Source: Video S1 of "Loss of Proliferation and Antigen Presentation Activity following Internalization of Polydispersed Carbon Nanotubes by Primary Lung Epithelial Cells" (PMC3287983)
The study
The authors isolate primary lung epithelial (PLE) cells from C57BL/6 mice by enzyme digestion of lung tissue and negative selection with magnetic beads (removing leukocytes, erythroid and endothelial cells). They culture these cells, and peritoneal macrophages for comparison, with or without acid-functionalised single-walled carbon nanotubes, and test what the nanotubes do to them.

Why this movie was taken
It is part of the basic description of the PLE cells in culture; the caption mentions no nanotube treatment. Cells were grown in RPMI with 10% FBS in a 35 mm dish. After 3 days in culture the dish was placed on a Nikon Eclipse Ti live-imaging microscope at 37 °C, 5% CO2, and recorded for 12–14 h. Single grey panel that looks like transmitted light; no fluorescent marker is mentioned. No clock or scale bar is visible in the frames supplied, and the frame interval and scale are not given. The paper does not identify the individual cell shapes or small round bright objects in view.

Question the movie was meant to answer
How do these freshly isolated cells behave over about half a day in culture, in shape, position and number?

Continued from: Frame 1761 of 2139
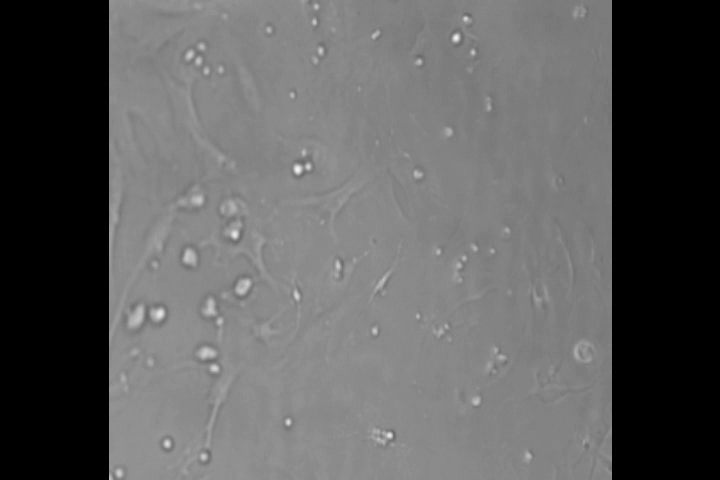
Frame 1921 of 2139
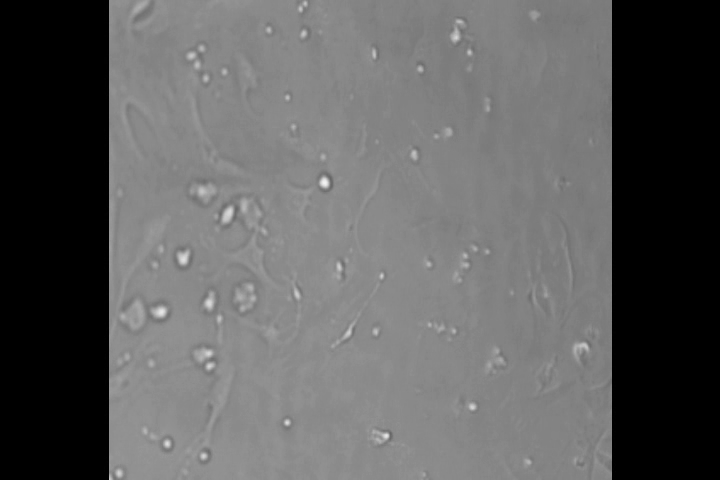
Flat cells are still dividing late in the recording: two of them do so in this interval (54–63 minutes in all if frames are evenly spaced). Beside a row of small bright bodies, a barely visible sheet draws into a bright oval, splits into two matched bodies and both flatten out of sight; sheet to pair takes about 9–11 minutes and re-flattening about 5–6. Nearer the far edge, beside a rounded cell with a bright rim, another sheet gathers into an oval and becomes two thin cells lying end to end.

The granular cell that rounded beside its branched neighbour does not divide, so its smooth phase was probably adhesion loss. It turns coarse and lobed early and stays whole. A tailed cell at the top of the cluster releases its neighbouring spindle and becomes a ragged mass, consistent with blebbing or membrane ruffling around weak adhesions.

At the left edge, the cell that broadens into a paler, angular body is the old neighbour; the compact daughter beside it and its sister stay compact, hours after their division.

The spindle beyond the cluster reverses polarity: it extends a lower process, then its thick body moves down it, trailing a long tail. The sheet above it shrinks to a small triangle as a refractile cell travels up to its edge. The contracted cell far below becomes more compact without splitting.

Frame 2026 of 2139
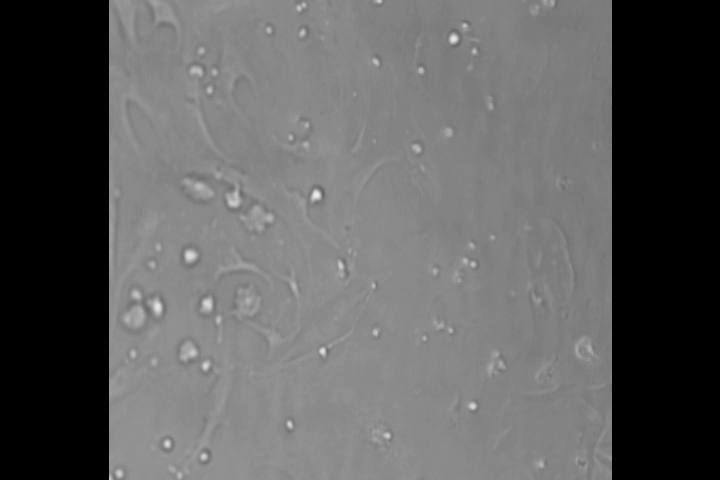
Cells keep trading compact and spread states (about 35–41 minutes if frames are evenly spaced). At the culture's lower edge a flat cell draws into a bright oval, buckles and thins out again; this could be another division, but the edge cuts it off and no clean pair is seen. The branched cell draws in the arm that reached the ragged cell above it and becomes a curved band, so it is less stable than I suggested. The ragged cell shifts away still ruffled, while a refractile oval beside it rounds up, then extends a thick process late on. The granular cell below tightens, then broadens with an uneven fringe, as a live cell re-attaching weakly might.

The downward-crawling spindle reaches far ahead with a thin process; its body advances and shrinks to a small bead, probably as the cell flattens. The small triangular sheet sends out a long arm, so its shrinkage was reversible.

At the left edge, the old broad neighbour tightens again while the compact daughter beside it stays compact; a small bright body comes in from the edge and reaches that daughter. The contracted cell far below fades into a granular patch, either re-spreading or breaking down.

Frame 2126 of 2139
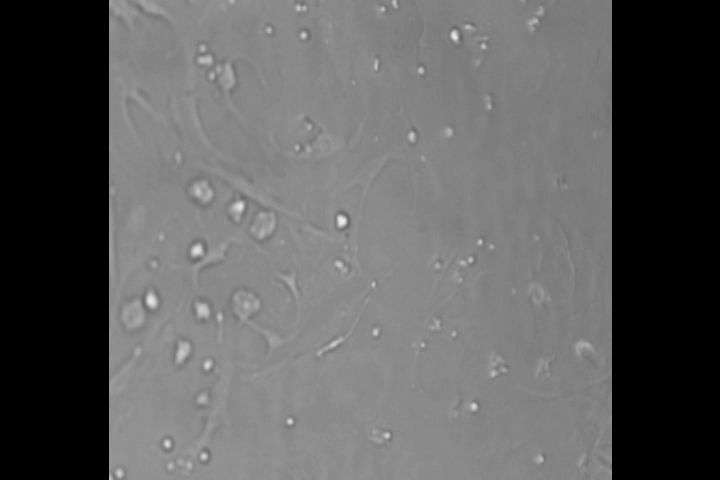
The cells end the recording still switching between gripping and letting go, with no sheet formed and no clear new division (about 34–39 minutes if frames are evenly spaced). The branched cell releases its right-hand arm early, contracts, then slowly elongates and thickens toward a rounded neighbour, as a repolarising cell would. Above it, a flat cell stretches into a long spindle, while the ragged cell smooths its lobes into a granular oval, so its ruffling was probably reversible membrane activity in a live cell.

The small body that came in at the left edge passes the compact daughter there and travels on to a lower neighbour and beyond, so it was probably motile, not a product of that cell. The downward-crawling spindle's bead thickens again within 6–7 minutes, so its flattening was temporary. Near the upper bright bodies, a faint arched cell thickens abruptly; contraction or mitotic entry are both possible. The contracted cell far below has not re-spread, which favours breakdown without proving death.

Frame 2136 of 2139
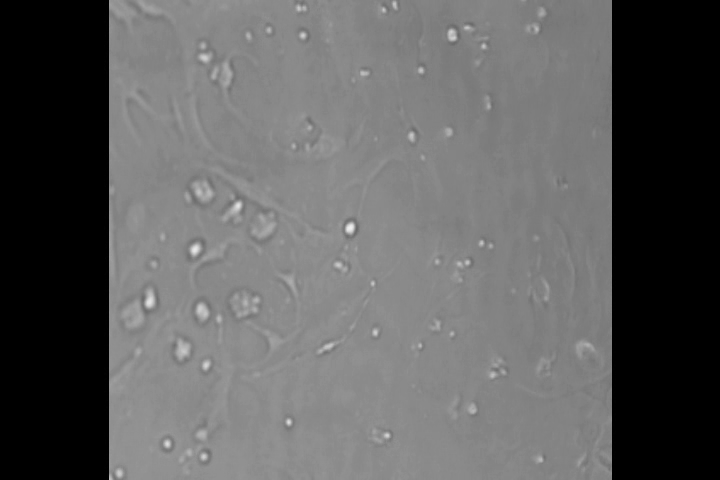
Compact cells keep changing shape within minutes right up to the end, while the spread cells mostly hold on; this interval is only about 3–4 minutes if frames are evenly spaced. The granular cell at the base of the cluster draws its pointed contact off the triangular neighbour's arm, then becomes a rosette of rounded lobes. This fits blebbing, in which cortical tension pushes membrane outward, although coarse granules or vacuoles could add to the texture. Apoptosis is possible, but similar lumpiness was reversible or preceded division here. In the upper cluster, a compact bright cell instead puts out a ragged fringe and elongates, probably by actin-driven protrusion.

The crawling spindle's body gathers into a bead and lengthens again, so its bead stage lasts barely a minute or two. Small bodies travel past stationary cells, one reaching a granular oval; they may be motile cells or loosely attached material carried by fluid. The arched cell stays extended, so mitotic entry remains unproven.

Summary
Lung cells without a continuous sheet behave as individuals, and they proliferate from start to near the end. Times assume frames evenly span 12–14 h. About nineteen likely divisions can be seen: five in the first 0.8 h, seven from about 1.5 to 6.5 h, five from about 7.8 to 10.5 h, and two at about 10–12.5 h, with quiet stretches between. Each runs in the same order: adhesions let go, the cell contracts to an oval or sphere, two bodies appear, and the daughters recover. Flat cells and spindles give daughters that flatten within minutes, mostly where they lie; one star-shaped daughter later crawls away. Compact granular cells give daughters that stay compact and motile for hours, and both daughters of one such cell divide again. Between divisions, cells round and re-spread, spindles crawl and reverse, and compact cells spread weak fringes and withdraw them, probably as adhesion and actin-driven spreading trade against actomyosin contraction. The culture ends as a sparse mixture of spread and compact cells.

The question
The movie answers this mostly. Shape: cells repeatedly round, spread, branch and elongate (frames 36–276, 541–876, 1641–2136). Position is answered qualitatively: some cells crawl and reverse direction, notably the star-shaped daughter (716–876) and the beaded spindle (1526–2026), while others stay anchored for hours; speeds need a scale. Number: many cells divide (1–276, 406–716, 876–1081, 1336–1641, 1761–1921), often with both daughters seen to re-spread, and no cell is clearly seen to die. The best candidate for death is the contracted cell far below the cluster (1641–2126). Net growth is still not counted, because cells cross the edges and flat cells fade from view. No confluent sheet forms.

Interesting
First, the divisions look too fast for the stated recording time. Sphere to pair usually takes about 15–30 frames, roughly 5–11 minutes, and flat cell to pair about 9–14 minutes, whereas mitosis averages about 45 minutes in seven human and mouse lines (PMC5077699). Two sister cells also divide again only about 6.3–8.8 h after their birth. Most simply, the frames lie further apart than assumed. I am confident of the frame counts and lineage, not of the cause. A time stamp or the original file would settle it.

Second, shape seems to be inherited: flat cells give flat daughters and compact granular cells give compact ones. This favours two cell types over one type in changing states, perhaps fibroblast-like or spread epithelial cells beside macrophages or type II cells. Identity is unknown. Staining for surfactant protein C, a type I marker, vimentin and CD45, matched to tracks, would test this.

Third, rounding is not always mitosis. Some compact cells become smooth or lobed and reverse without splitting, then one of them divides later; the useful sign is a smooth sphere followed by a matched pair. Small bright bodies that travel past cells add false pairs. A cell-cycle reporter, a nuclear label and tracer beads for flow would separate these cases.

